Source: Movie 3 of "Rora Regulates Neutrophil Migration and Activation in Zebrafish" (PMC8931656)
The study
The authors test whether the microRNA miR-99 and the transcription factor RORα have a role in neutrophil migration and antibacterial defence, using zebrafish larvae, human neutrophil-like cells and primary human neutrophils.

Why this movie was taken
To test ROR drugs on human cells. Neutrophils from healthy donors' blood were incubated for 1 h with or without inhibitor, mixed 3:1 with Matrigel and loaded into a collagen-coated chemotaxis slide; the chemoattractant fMLP was put in the right reservoir (image orientation is not stated). Four labelled panels: DMSO (control, top left), SR3335 (RORα inverse agonist, top right), SR2211 (RORγ inverse agonist, bottom left), SR1001 (pan-ROR inhibitor, bottom right); the matching figure gives 50 µM for each drug. Greyscale 10x phase images, no fluorescent marker; coloured lines are cell tracks added with MTrackJ. No clock is printed. The legend says 50 min at 30 s intervals, the methods 2 h at 1 min; neither clearly fits the file's 45 frames. Scale bar 50 µm in the movie legend (100 µm in the matching figure).

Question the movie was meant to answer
Does each ROR inhibitor change how primary human neutrophils move in an fMLP gradient, compared with DMSO?

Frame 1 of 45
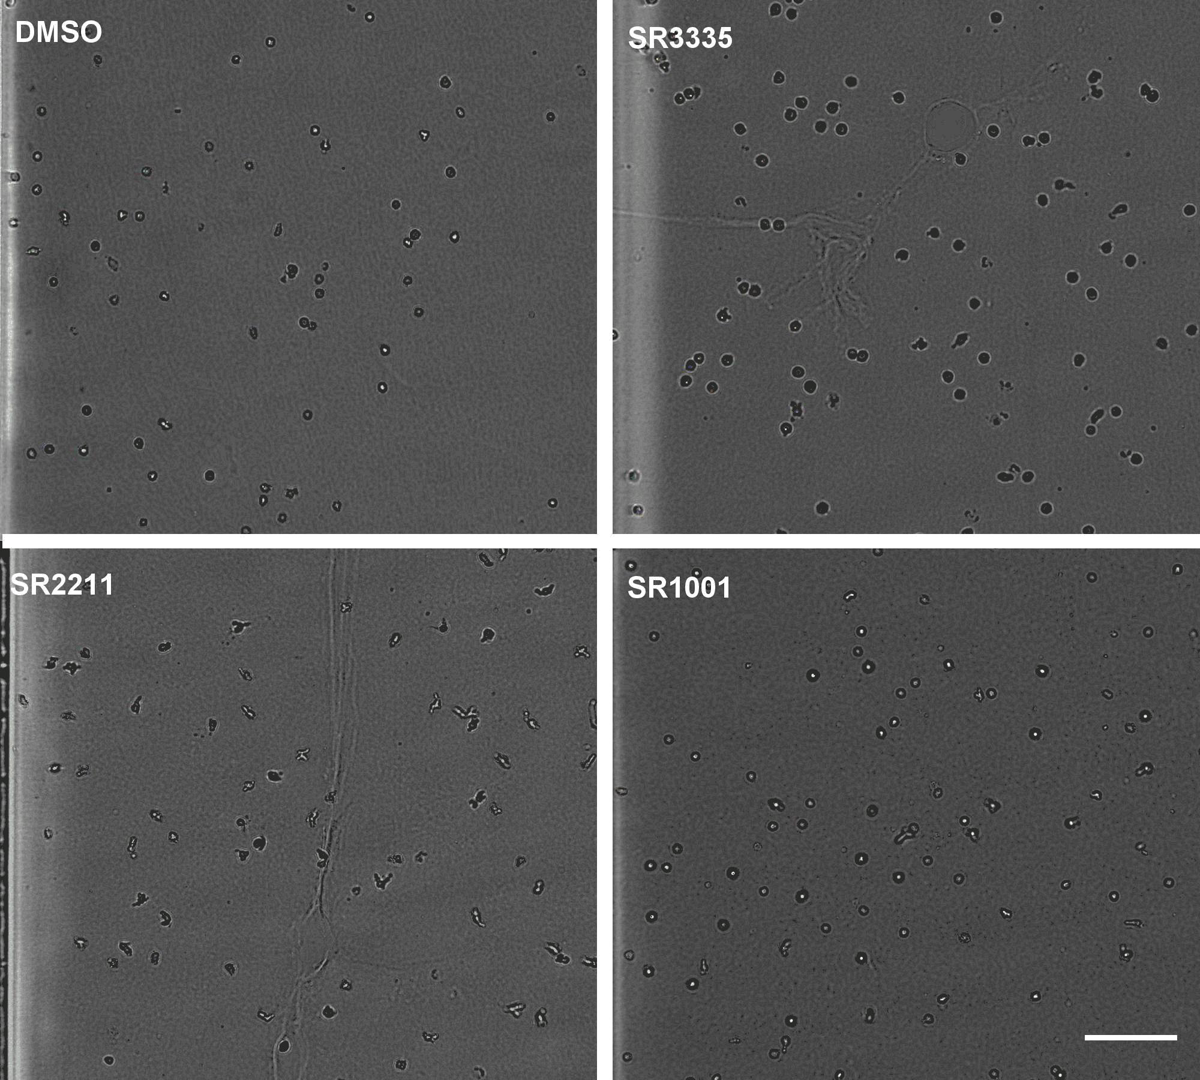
Each panel holds neutrophils from human blood, embedded in a Matrigel mix within a chemotaxis chamber, with the bacterial-type peptide fMLP diffusing from one reservoir. From other work, neutrophils sense fMLP through the Gi-coupled receptor FPR1. Signalling through PI3K and Rac then builds actin at a leading edge, while RhoA and myosin contract the rear, so a round cell polarises and crawls amoeboid-fashion through the matrix. RORs are transcription factors, so an inverse agonist should act by lowering target-gene expression. An hour's pretreatment leaves limited time for protein levels to fall, and 50 µM may also hit other targets or stress the cells.

In this first frame, the cells already differ in shape. Many SR2211-treated neutrophils are elongated or irregular, as expected of polarised cells. Most SR3335-treated cells are round and smooth-edged, with a few elongated or lobed and some ragged ones that may be damaged. DMSO and SR1001 cells are mainly round with a polarised minority, so roundness alone does not separate drug from control. The cells could be unstimulated, not yet reached by fMLP, or unable to polarise, and focus also alters their outline. No tracks are drawn yet; migration and its direction remain to be tested.

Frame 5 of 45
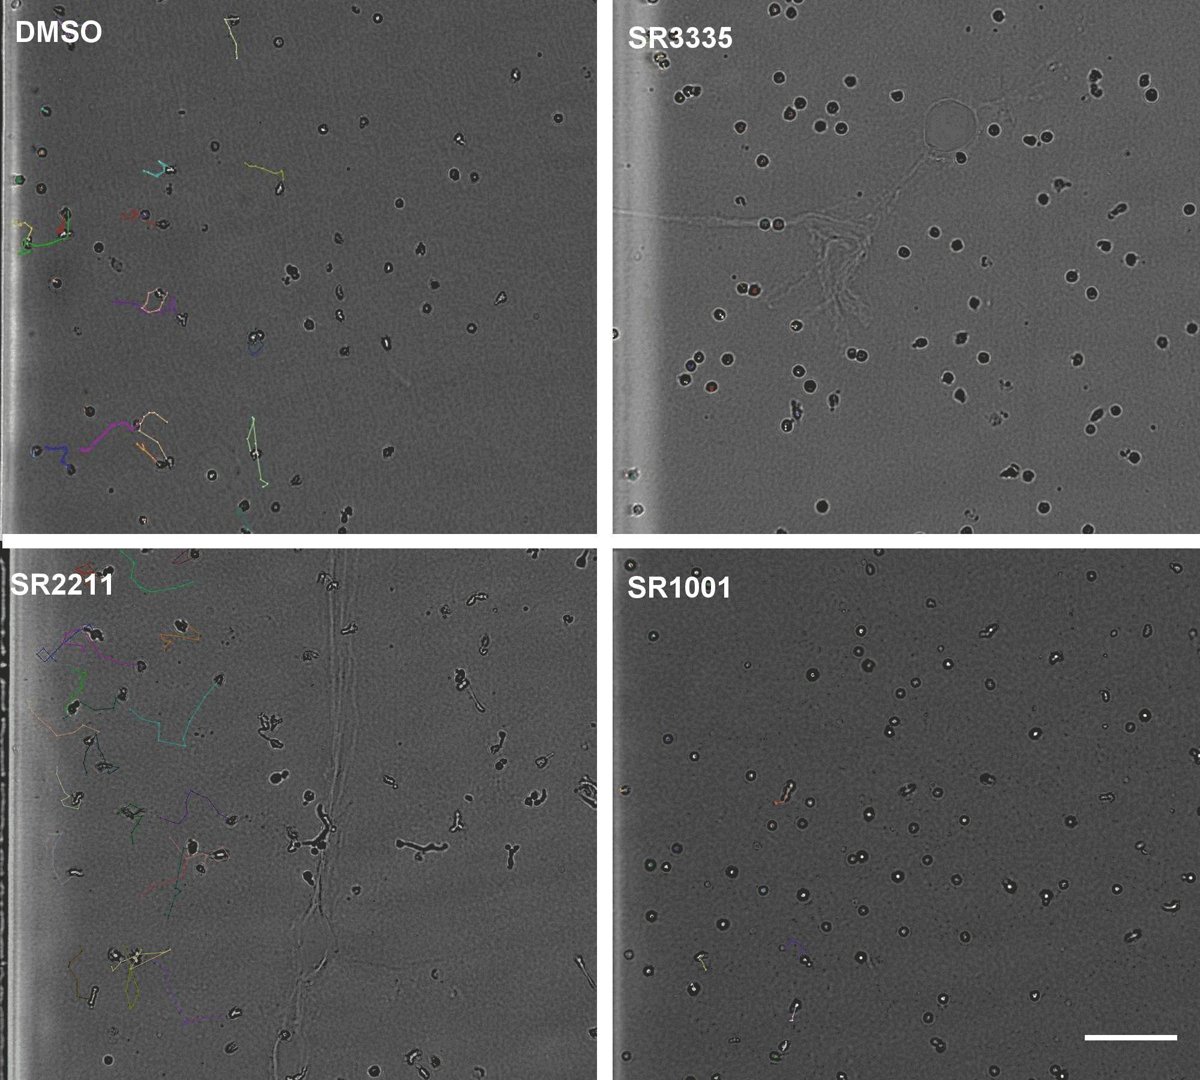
Control neutrophils are now polarising and crawling, so in this chamber they can translate stimulation into movement through the gel. Somewhat under half of the DMSO cells shift in each frame, and several leave jagged paths several cell diameters long, some doubling back. SR2211-treated cells are more active still: over four-fifths shift per frame, repeatedly changing shape. Some meet in clumps, possibly by chance or through relayed signals such as LTB4, and a few form long, thin bodies, either stretched single cells or cells in a row.

SR3335-treated neutrophils stay almost where they were: only about one in twenty shifts per frame, marked cells have scarcely any path, and most remain round. SR1001 is intermediate. Most cells stay put, but about a fifth, mainly elongated and mostly untracked, step roughly one cell diameter at a time, and a quarter of the starting positions are already empty. Since the RORγ ligand leaves crawling intact, this pattern fits a RORα requirement, probably upstream of front–rear polarity. Drug toxicity or unequal fMLP exposure between chambers could also explain it.

The winding paths show motility, not yet chemotaxis, and tracks cover only selected cells, mostly near one chamber edge.

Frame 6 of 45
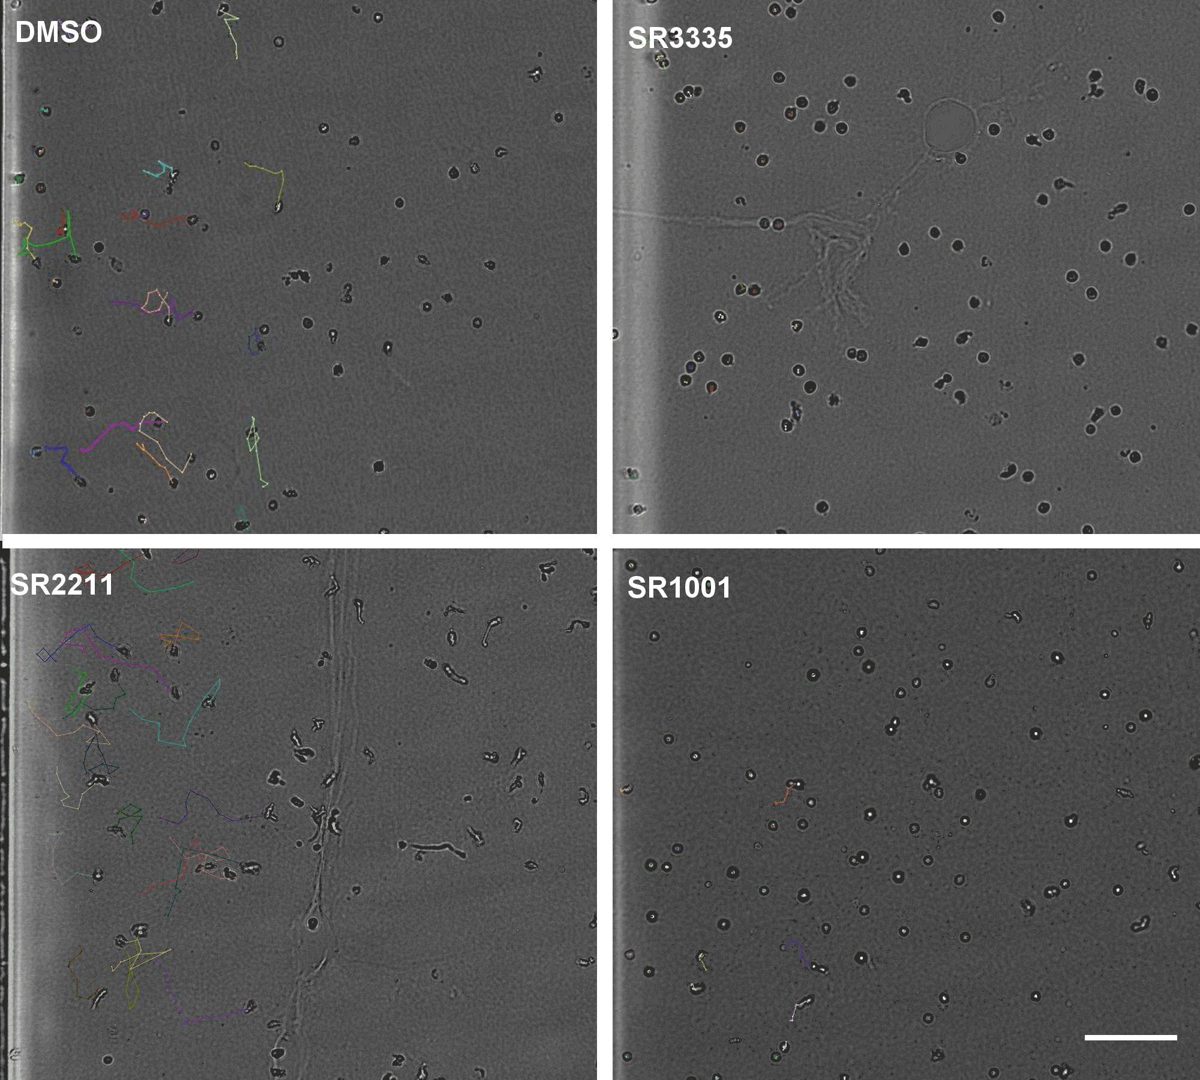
The control and RORγ-inhibited neutrophils keep crawling, but without a heading shared across the field. Several tracked cells near the chamber edge step inward in both, and cells chosen near an edge have little room to go the other way. Among all the moving SR2211 cells, inward and backward steps are about equally common, and most moving DMSO cells step along the edge rather than inward. In SR2211 the branched cluster beside the matrix fold loosens into separate compact cells, so at least some contacts are transient, while a long, thin body beyond the fold persists.

SR3335-treated neutrophils hold their positions, yet a few change outline in place: one extends a tapered process, another lengthens. This weakens the idea that the drug simply kills all cells or freezes their cytoskeleton. Probably some cortical actomyosin still works but is not organised into a stable front and rear with productive traction; passive blebbing of damaged cells could look similar. In SR1001, an elongated minority of roughly one cell in five still advances among stationary round cells, so its block is incomplete.

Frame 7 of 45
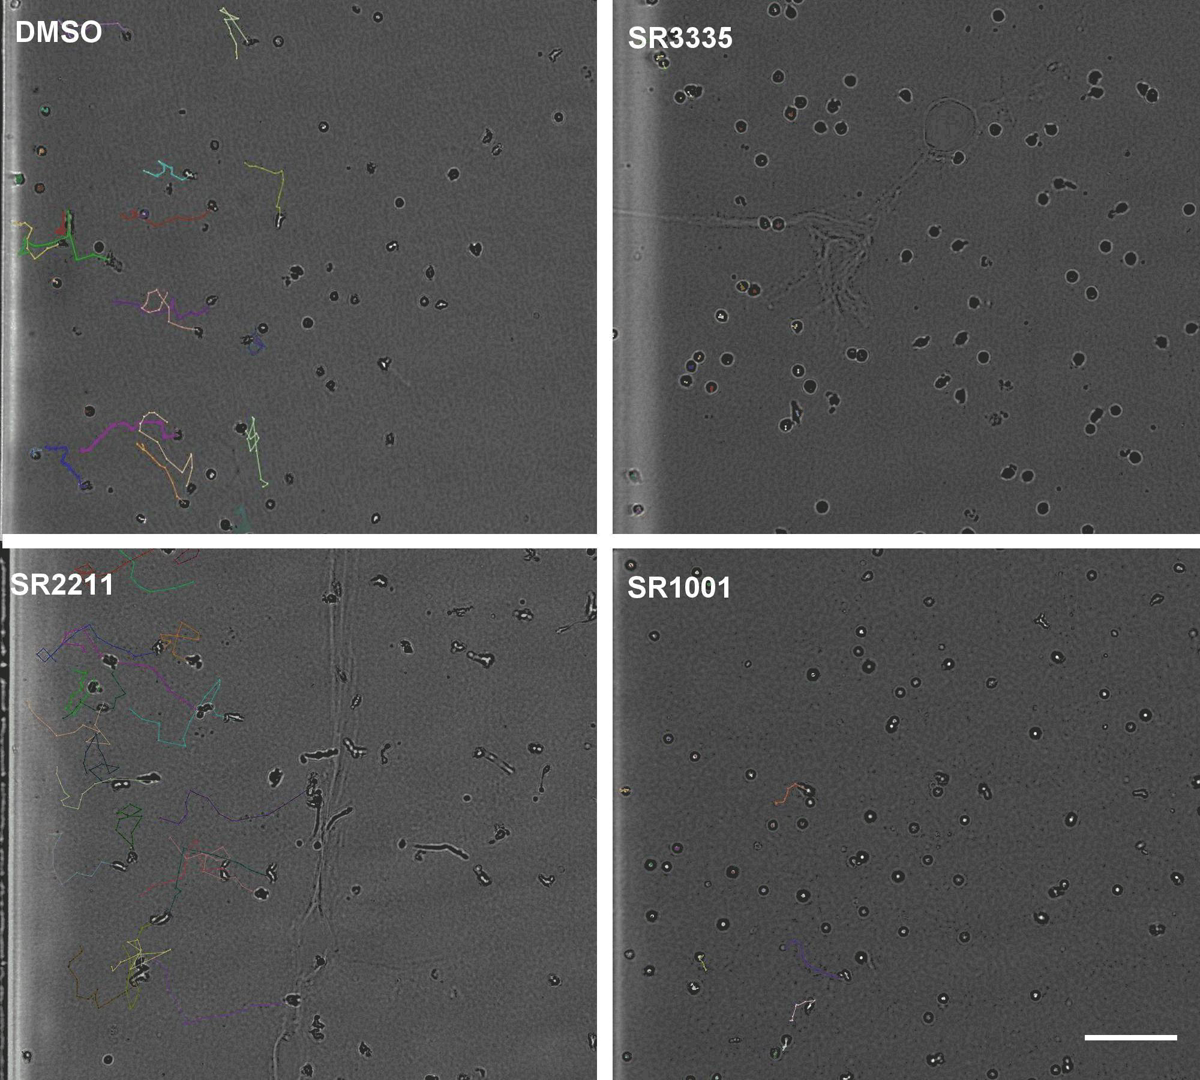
A directional bias now appears in the RORγ-inhibited neutrophils: half of the moving SR2211 cells step chiefly inward from the chamber edge and few step back toward it. FPR1 signalling probably keeps renewing the leading edge on one side. Several tracked DMSO cells near the edge also advance inward again, but moving DMSO cells across the field step inward and backward equally often, and the SR1001 movers are too few to judge. The direction of the fMLP source in the image is unknown, so chemotaxis remains unproven.

Two tracked SR2211 cells have reached the matrix fold. Some cells there lie along it and others across it, so contact guidance is possible but not uniform. The long, thin body beyond hardly shifts while its neighbours move. It looks smooth and continuous, so it may be one stretched cell with a stuck rear rather than a chain; in other work, neutrophils that cannot retract the uropod become similarly elongated (PMC9630475).

SR3335-treated neutrophils still gain no ground, yet a round cell pushes out a small bump and two others taper at both ends. Focus shifts in this panel, but most neighbours stay round, so these changes are probably real. Some cells can thus deform, without turning that into net movement; blebbing in stressed cells remains possible.

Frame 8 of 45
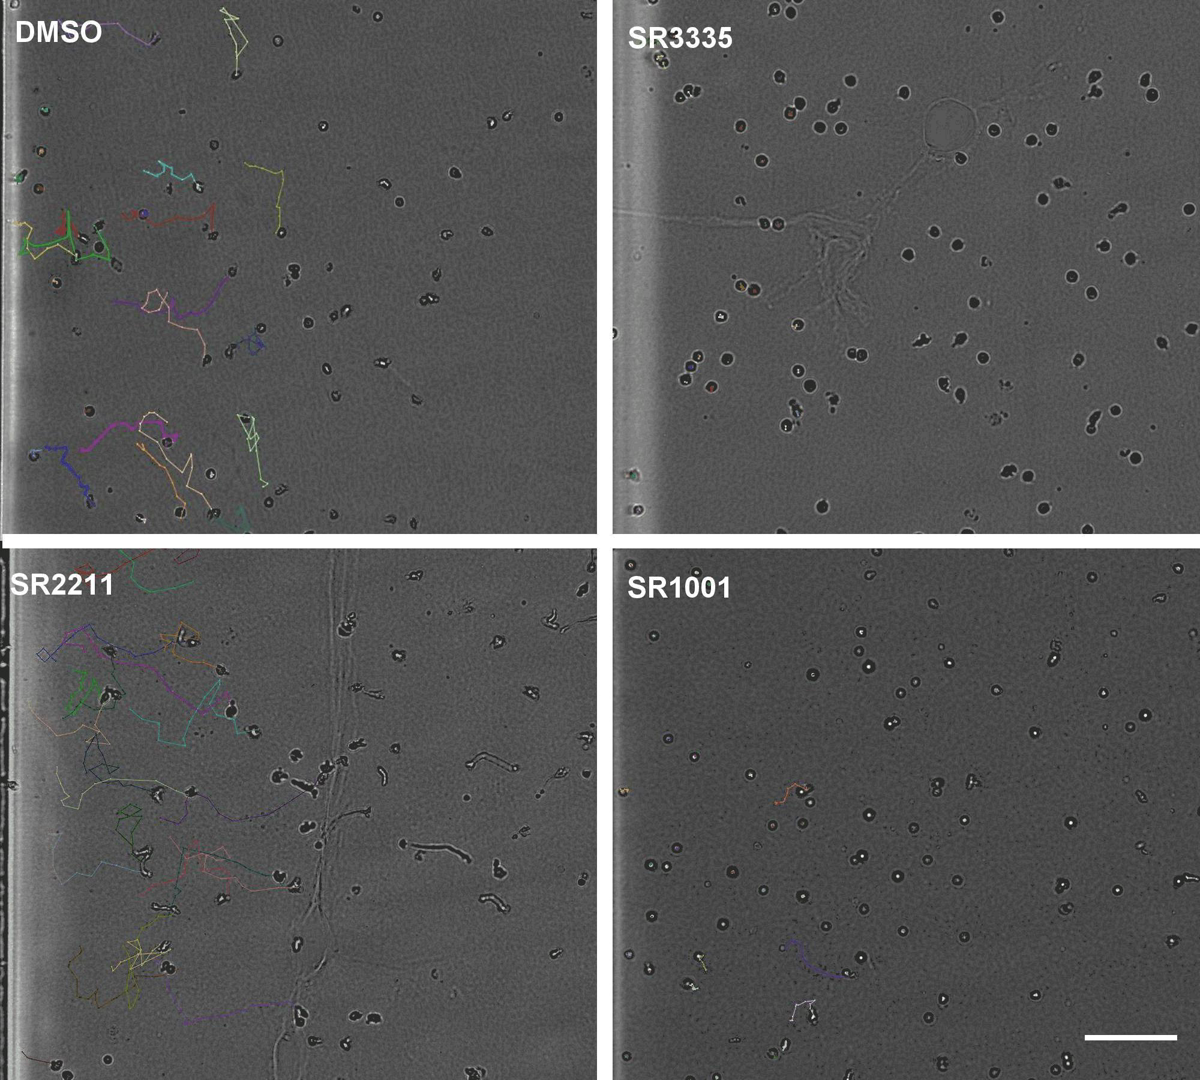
Control neutrophils keep crawling in scattered directions: some tracked DMSO cells that had stepped inward now step along the chamber edge, in opposite senses. This is probably the turning of amoeboid cells whose leading edges are repeatedly rebuilt, with fMLP giving at most a weak steer so far. In SR2211, nearly half of the moving cells still step chiefly inward, whereas the column of cells along the matrix fold has broken up and cells now gather beside or across it. Stable contact guidance by the fold therefore looks less likely. The long, thin body beyond it persists.

SR3335-treated neutrophils remain in place, but their shapes keep changing. One round cell has lost its small bump, one tapered cell has become lobed, and another has shortened and rounded. Such reversal argues for some active cortex, though blebbing under stress remains possible. What they lack is sustained polarity or effective traction. In SR1001, most cells stay round and stationary, and tracked movers gain little.

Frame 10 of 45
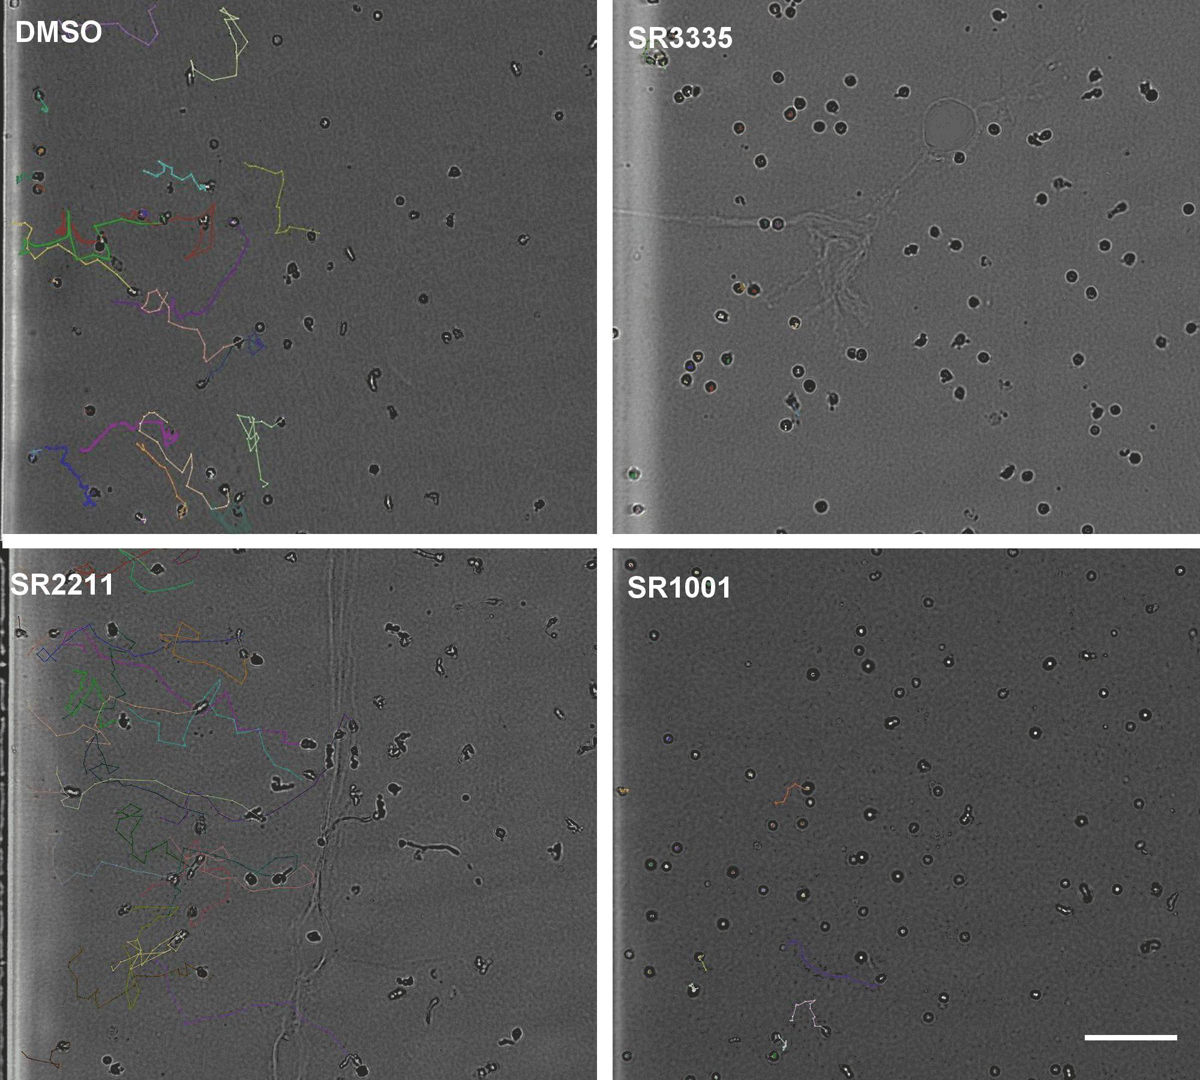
Control neutrophils now lean inward across the field, with steps no longer than before. Inward steps outnumber backward ones by more than two to one in both DMSO and SR2211, yet several DMSO cells swing back toward the edge. Each cell probably keeps rebuilding its front, so its heading is only loosely steered. Tracked SR2211 cells mostly still move inward, and one path now crosses the matrix fold, so the fold is not a firm barrier. Another tracked cell turned along it, and cells again line its upper part, so my earlier doubt about contact guidance was too strong. One elongated SR2211 body beyond the fold has given way to compact cells, again suggesting transient shapes or contacts.

SR3335-treated neutrophils still hold position. One round cell turned irregular in place and another lengthened, consistent with cortical activity without net displacement, though stress blebbing remains possible. In SR1001, two tracked cells gain a little ground and untracked elongated cells shift too, roughly a fifth of the cells in all, while most stay round and stationary: partial inhibition, if exposure was equal.

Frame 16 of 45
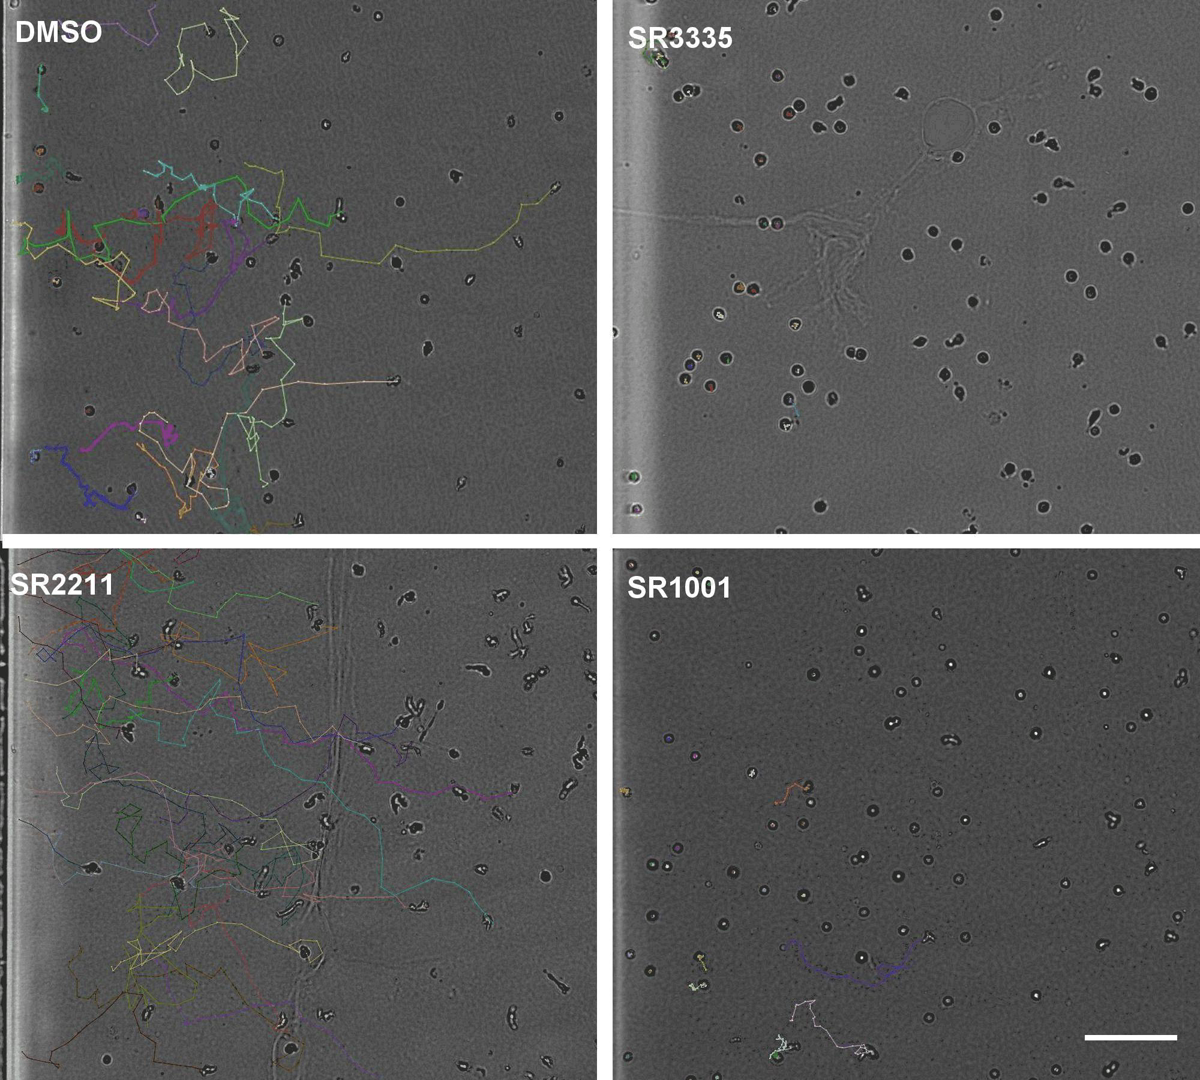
Control and RORγ-inhibited neutrophils now include some cells that hold a heading over several steps, so their polarity can outlast a single cycle of protrusion. One DMSO cell runs far inward and another makes a long inward step, while neighbours loop or backtrack. Several SR2211 cells cross the matrix fold and continue well beyond it; others turn or linger there, so it steers or slows some cells without stopping all. These runs began far enough from the chamber edge to allow retreat, so confinement explains the bias less well. A shallow fMLP gradient stabilising one front is probable, but its orientation is unconfirmed. The long, thin SR2211 body has gone and elongated cells now gather elsewhere, so it was temporary, whether a stretched cell or a row of cells.

SR3335-treated neutrophils nearly all keep their places, with only small, partly reversible shape changes. In SR1001, one tracked cell turns and advances and another moves inward among stationary round cells. Some cells therefore retain working motility machinery, through incomplete inhibition or differing sensitivity.

